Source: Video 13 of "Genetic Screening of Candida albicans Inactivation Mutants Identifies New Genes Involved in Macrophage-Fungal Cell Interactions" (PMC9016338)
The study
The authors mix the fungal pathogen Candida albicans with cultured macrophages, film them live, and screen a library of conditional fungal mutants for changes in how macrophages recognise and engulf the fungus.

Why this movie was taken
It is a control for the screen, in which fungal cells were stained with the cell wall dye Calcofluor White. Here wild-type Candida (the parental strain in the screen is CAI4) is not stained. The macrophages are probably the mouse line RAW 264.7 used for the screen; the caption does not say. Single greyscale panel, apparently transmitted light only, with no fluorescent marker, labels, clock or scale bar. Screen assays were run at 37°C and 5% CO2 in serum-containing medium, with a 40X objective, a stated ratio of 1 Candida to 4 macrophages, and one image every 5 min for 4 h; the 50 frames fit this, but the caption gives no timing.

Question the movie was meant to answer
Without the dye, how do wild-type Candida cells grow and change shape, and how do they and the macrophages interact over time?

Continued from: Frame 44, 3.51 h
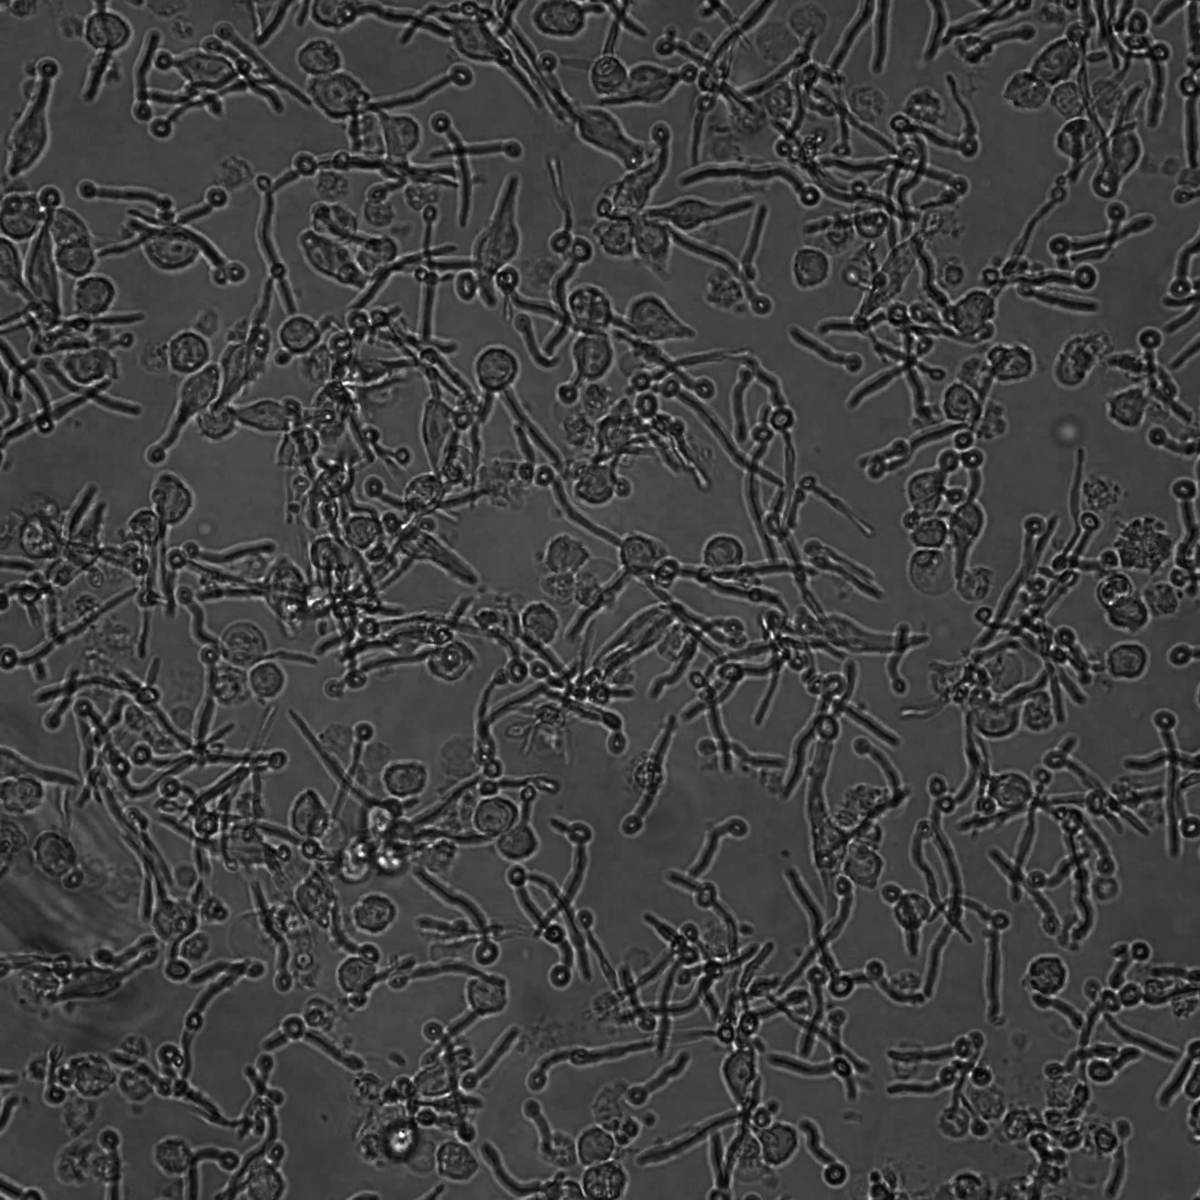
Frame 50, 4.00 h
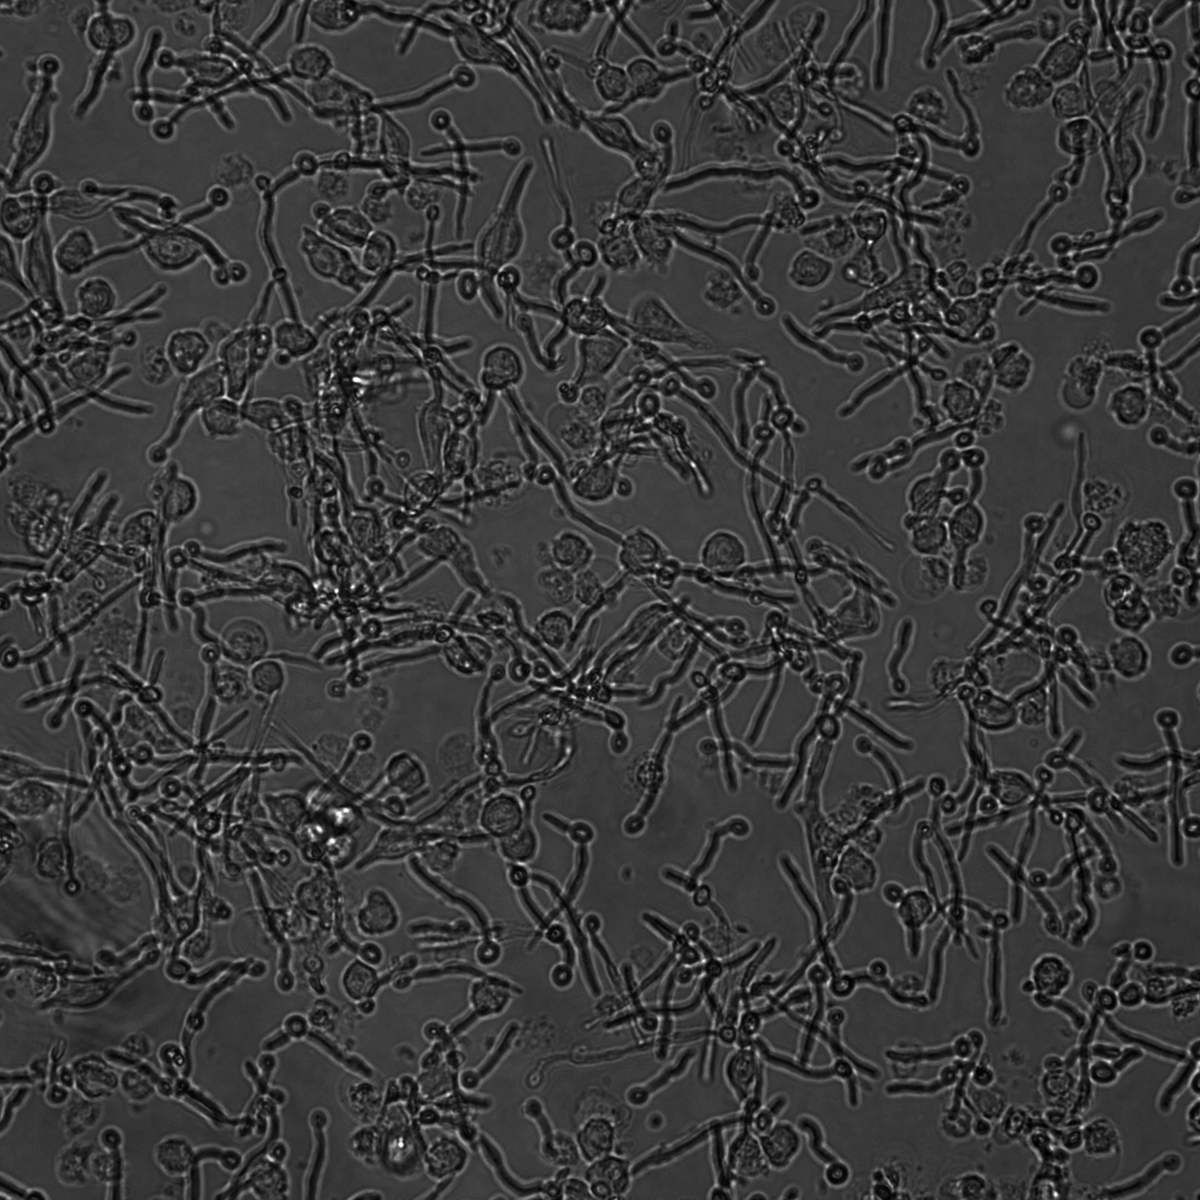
The contest ends unresolved: *Candida* keeps elongating and macrophages keep stretching along it, but neither side clearly wins. The pointed macrophage in the central-left aggregate lengthens further and by 3.92 h its tip reaches the neighbouring tangle; its body then looks wider than its long tail. Growth of an enclosed filament or actin-driven extension along an outside one could each explain this. Near the upper-left edge, an elongated macrophage now lies along a formerly free tube, while a spindle near the top contracts by 3.67 h to a small knob at the far end of a tube, so stretching is still reversible. Free tubes that keep growing gain only modest length, about one mother-cell width per hour.

Some host cells now look as if they are failing. One at the left edge changes from a compact round cell to a larger speckled patch beside filaments, and the ballooned macrophage right of centre fades to a thin ring with its contents clumped at one side. Membrane damage and swelling would fit best, since neighbouring cells stay sharp, but without a death marker lysis is unproven.

Unstained *Candida* therefore forms filaments and engages macrophages without Calcofluor White, but this movie alone cannot show whether the dye alters the rate or efficiency.

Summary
*Candida* turns warmth and serum into polarised growth, and the macrophages meet a target that becomes too long to enclose easily. At 0.00 h the fungus is yeast, and the rounded macrophages touch it mostly by settling and drift. Germ tubes are clear by about 0.57 h and widespread by 0.82 h, including on isolated yeasts, so host contact is not needed. Tubes then extend at nearly constant width, adding about one mother-cell width every 40 to 60 minutes, consistent with Cdc42-directed secretion at the tip. By 1.55 h macrophages gather around filaments and some turn angular. From about 1.80 h some become spindles along tubes; one near the upper right advances along a whole tube between 1.88 h and 2.12 h, then draws back from its tip by 3.18 h. Stretching spreads through 2.94 h, but some cells round up again while others stay round. A few macrophages fail visibly: one balloons from 1.88 h, and another turns pale before a tube grows across it by 2.69 h. Lysis is likely there but unproven. By 4.00 h filaments and macrophages form tangled networks and *Candida* is not visibly halted. Times assume the interval of about 5 min.

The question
The movie answers this partly. It shows fungal shape change clearly: unstained yeasts at 0.00 h, germ tubes across the population by 0.82 h, longer tubes at 1.55 h and 2.37 h, and interlaced filaments at 4.00 h. It shows the interaction less clearly: loose contact early, clustering by 1.55 h, then macrophages stretched along filaments at 2.37 h and 4.00 h. Partial engulfment is the likeliest reading of the spindles, and RAW macrophages expressing Dectin-1 are known to take in most long hyphae only partly (PMC5897098), but overlap can mimic it; two early candidates here proved to be overlap. Without a membrane or viability marker, I cannot count uptake, show closed phagosomes or prove killing on either side. A stained, wild-type-like mutant in the same study also forms tubes and meets stretched macrophages, but it is not the same strain or density, so the pair cannot show whether Calcofluor White changes any step.

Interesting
1. Macrophages often engage the tube while the mother yeast stays outside, as with the thick tube at 2.37 h, though the upper-right cell began at the mother. Tips may be more adhesive, or simply extend into macrophages. In J774.1 macrophages the end met first appeared random, with faster uptake from the yeast end (PMC3305454). I am moderately sure of the pattern, not the cause. Score first-contact sites against chance, with β-glucan and mannan labelling and inside/outside staining.

2. Macrophages elongate mainly along filaments, while many away from them stay round. Filaments may act as adhesive tracks, or enclosed hyphae may push from within. I am fairly sure of the association but unsure of the mechanism. Image a membrane marker and LifeAct in 3D, inhibit actin, and compare growth-arrested filaments.

3. Filaments and macrophages join into networks, and some germinated yeasts swing into them. Macrophage pulling, fungal adhesins such as Als3, or drift could gather them; macrophages can fold hyphae using actin and myosin (PMC8053999). I am fairly sure of the tangling but unsure of active pulling. Compare fungus alone, *als3* mutants and myosin II inhibition, tracking filament movement under each.

